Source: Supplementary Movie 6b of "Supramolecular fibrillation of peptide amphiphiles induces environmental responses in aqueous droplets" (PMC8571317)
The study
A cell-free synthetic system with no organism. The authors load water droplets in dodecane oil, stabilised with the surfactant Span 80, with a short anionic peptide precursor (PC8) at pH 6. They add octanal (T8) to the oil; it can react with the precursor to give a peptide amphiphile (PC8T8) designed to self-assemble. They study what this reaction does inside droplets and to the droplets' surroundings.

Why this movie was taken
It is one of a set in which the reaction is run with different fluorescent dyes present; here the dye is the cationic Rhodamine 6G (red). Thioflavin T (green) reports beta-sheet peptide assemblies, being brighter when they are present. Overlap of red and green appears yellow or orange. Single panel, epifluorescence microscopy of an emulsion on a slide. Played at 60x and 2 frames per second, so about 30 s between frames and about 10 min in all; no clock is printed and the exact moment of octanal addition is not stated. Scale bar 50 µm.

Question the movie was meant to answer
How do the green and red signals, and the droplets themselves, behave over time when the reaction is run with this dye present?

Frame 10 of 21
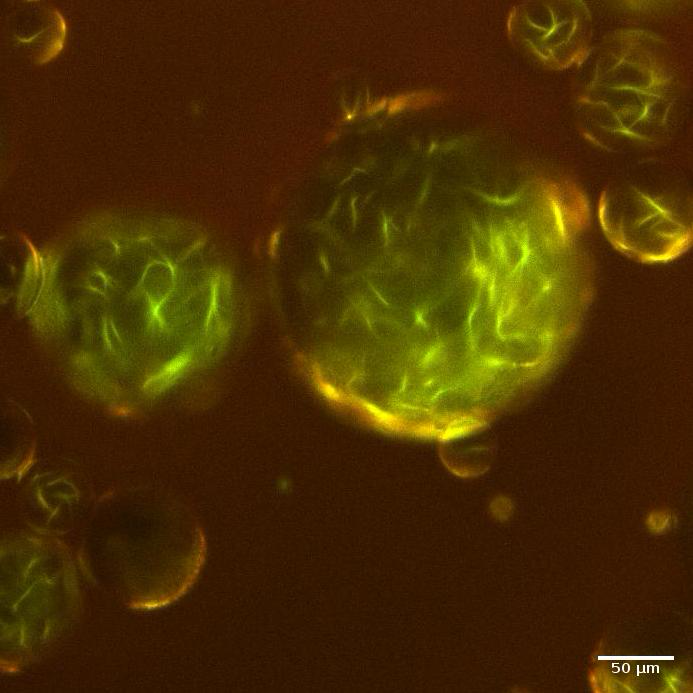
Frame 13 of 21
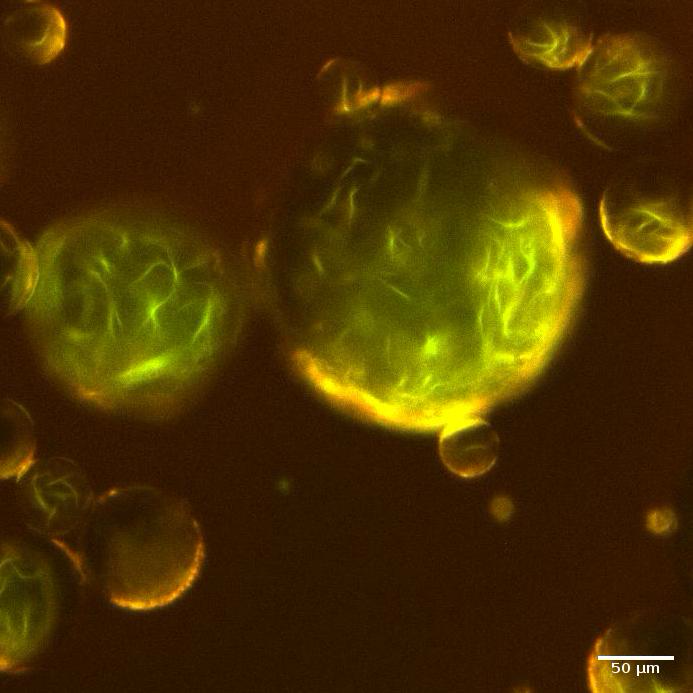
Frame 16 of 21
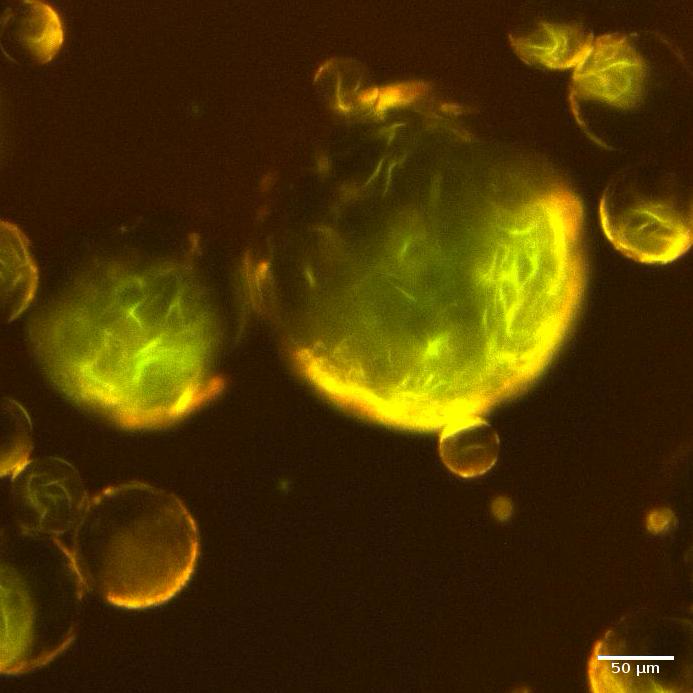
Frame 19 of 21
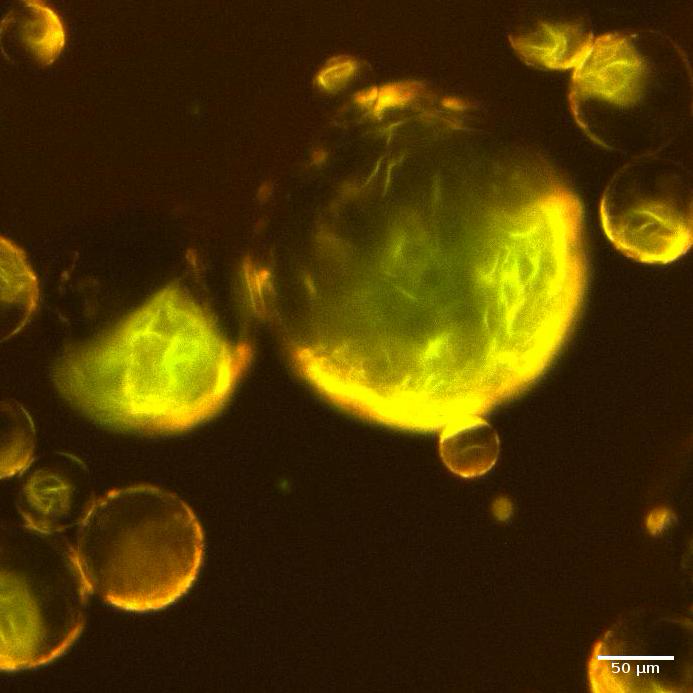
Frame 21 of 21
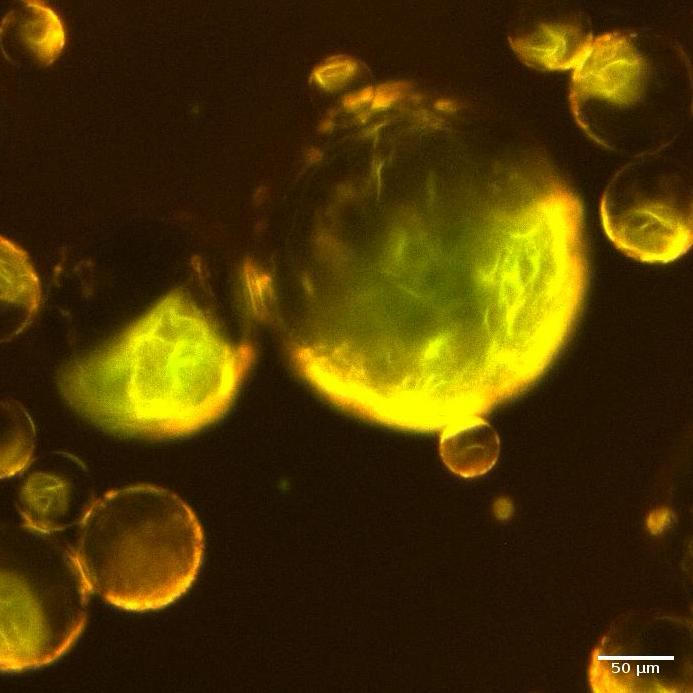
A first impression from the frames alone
Peptide gels contract to one side inside surviving droplets; one becomes a straight-edged wedge. Seen: the Thioflavin T-positive network first fills the droplet, then withdraws from the upper flank (about frames 15-17) and becomes a dense wedge with nearly straight sides by frames 18-21. Faint dye-positive fragments stay along the old interface. Other droplets contract in different directions, each leaving a fibre-poor space inside a thin rim. Established: fibre gels can expel liquid as their strands bundle. Inference: the straight sides and apex suggest tension between a few pinning sites, with the gel torn from the interface elsewhere. This would make it a self-stressed network, a passive analogue of a contracting cytoskeleton. The driver is unknown; tail bundling, loss of charge repulsion and continued conversion of PC8 are all possible.

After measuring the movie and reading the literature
Peptide gel pulls to one side of droplets
In four of seven droplets examined closely in this movie, a network of synthetic peptide fibres that had filled the water drew together and left fibre-poor liquid inside a droplet that stayed in place; why it does so was not tested.

What is missing comes first. Nothing here tests why the gel retracts, whether its straight edges bear tension, or its shape in depth. Those need time-resolved z-stacks, cutting or changed salt, and no tool calls remain for other movies or figures.

What is seen: octanal turns the peptide into fibres that fill the droplets, and in 4 of 7 droplets examined closely the filled network then draws together and leaves fibre-poor liquid; one is ambiguous and two do not do it. Only one droplet makes the straight-edged wedge. In that droplet dense area falls 14% from frame 14 to 21, mean green rises from 92 to 160, and the mass becomes nearly convex. Flow converges in nine of nine steps, while the fused neighbour stays near zero.

Several numbers limit this. Total green rises by half, so more than compaction is going on. Curl is as large as divergence. The vacated zone is only slightly darker than far oil at the end, so droplet survival rests mainly on visible rims and on TAMRA tracer beside one-sided gels in another movie.

Two of five other movies show similar clearing by eye: Rhodamine B and no dye. Of four Rhodamine B droplets measured, two lose area and two gain it. This suggests that Rhodamine 6G is not required, but the no-dye case was not measured. The test for a shared direction is inconclusive because many circles were misplaced.

My inference is syneresis: fibres bundle, the network compacts and recedes towards where it still touches the interface. The source's electron micrographs show bundling over minutes. Movement to the cortex, tipping out of focus and rotation remain possible, together about a third.

The paper prints the wedge in Supplementary Fig. 8 at 600 s, as an example of coalescence. Its text describes movement from core to cortex; I found no description of contraction in the text read. The nearest mechanism that I opened is bulk syneresis of a dipeptide hydrogel over hours. What remains new is a minutes-scale, one-sided version inside droplets: real in this movie, variable between droplets, and a new case of a known kind.

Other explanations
1) Loose fibres move to the cortex and grow there (the paper's account): about 15% as the main cause. For: rising total signal, rim-coated droplets. Against: ring and bundles shrink and move together in frames 12-17, ending one-sided. 2) Gel tips, sinks or leaves focus: about 10%. For: epifluorescence, rising integrated signal. Against: different in-plane directions and timing, a stable neighbour. Not excluded without z-data. 3) Rotation of an already one-sided shell: about 8%. For: curl values, and the turning offset of one small 7b droplet. Against: falling area, rising solidity. 4) Droplet shrinks: about 2%. Against: persistent rims, and TAMRA tracer outside one-sided gels. Direction set by contacts or octanal: Rayleigh R 0.14, p 0.39, n=48 (7b); R 0.02, p 0.99, n=41 (Movie 2); cosine to nearest neighbour -0.06 and -0.04 (SE 0.12, 0.17). Many 7b circles are misplaced, so this is inconclusive, and the upper-right gel does collapse towards its contact.

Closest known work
Nearest opened for mechanism: PMC9299832 (passages), a dipeptide hydrogel that expels about 58% of its water by 18 h through fibre-fibre interactions; same kind of process, but bulk, hours, no droplet. Nearest for the system: the source PMC8571317 (opened), which reports bundling and move to cortex and pictures but does not describe the retraction. PMC11322001 (opened, passages): peptide-DNA filaments placed at cortex or lumen of water-in-oil droplets; no one-sided contraction in the passages read. Abstract or title only: PMC7173961 (actomyosin in droplets, polar or centred, motor driven), PMC12934255 (peptide fibre network in droplets), PMC10940629 and PMC8319318 (motor-free ring contraction). Left as new: minutes-scale, one-sided retraction inside a droplet, and one straight-edged wedge. The search was limited to open papers and few queries.

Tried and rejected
Global drift or focus change (stable neighbour) and saturation do not explain it; local tipping out of focus is not excluded. Automatic rim-radius tracking in 7b gave inconsistent radii and was discarded. The direction census is inconclusive. My first wording, a network shrinking to about half the droplet, is withdrawn as a measure of contraction: about half (16719 of about 34000 px) is the final dense area, while the measured fall is 14% (fixed threshold), about 28% (summed flow) or 36% (contaminated mask). My first statement that the droplet size was unchanged is reduced to an impression by eye.

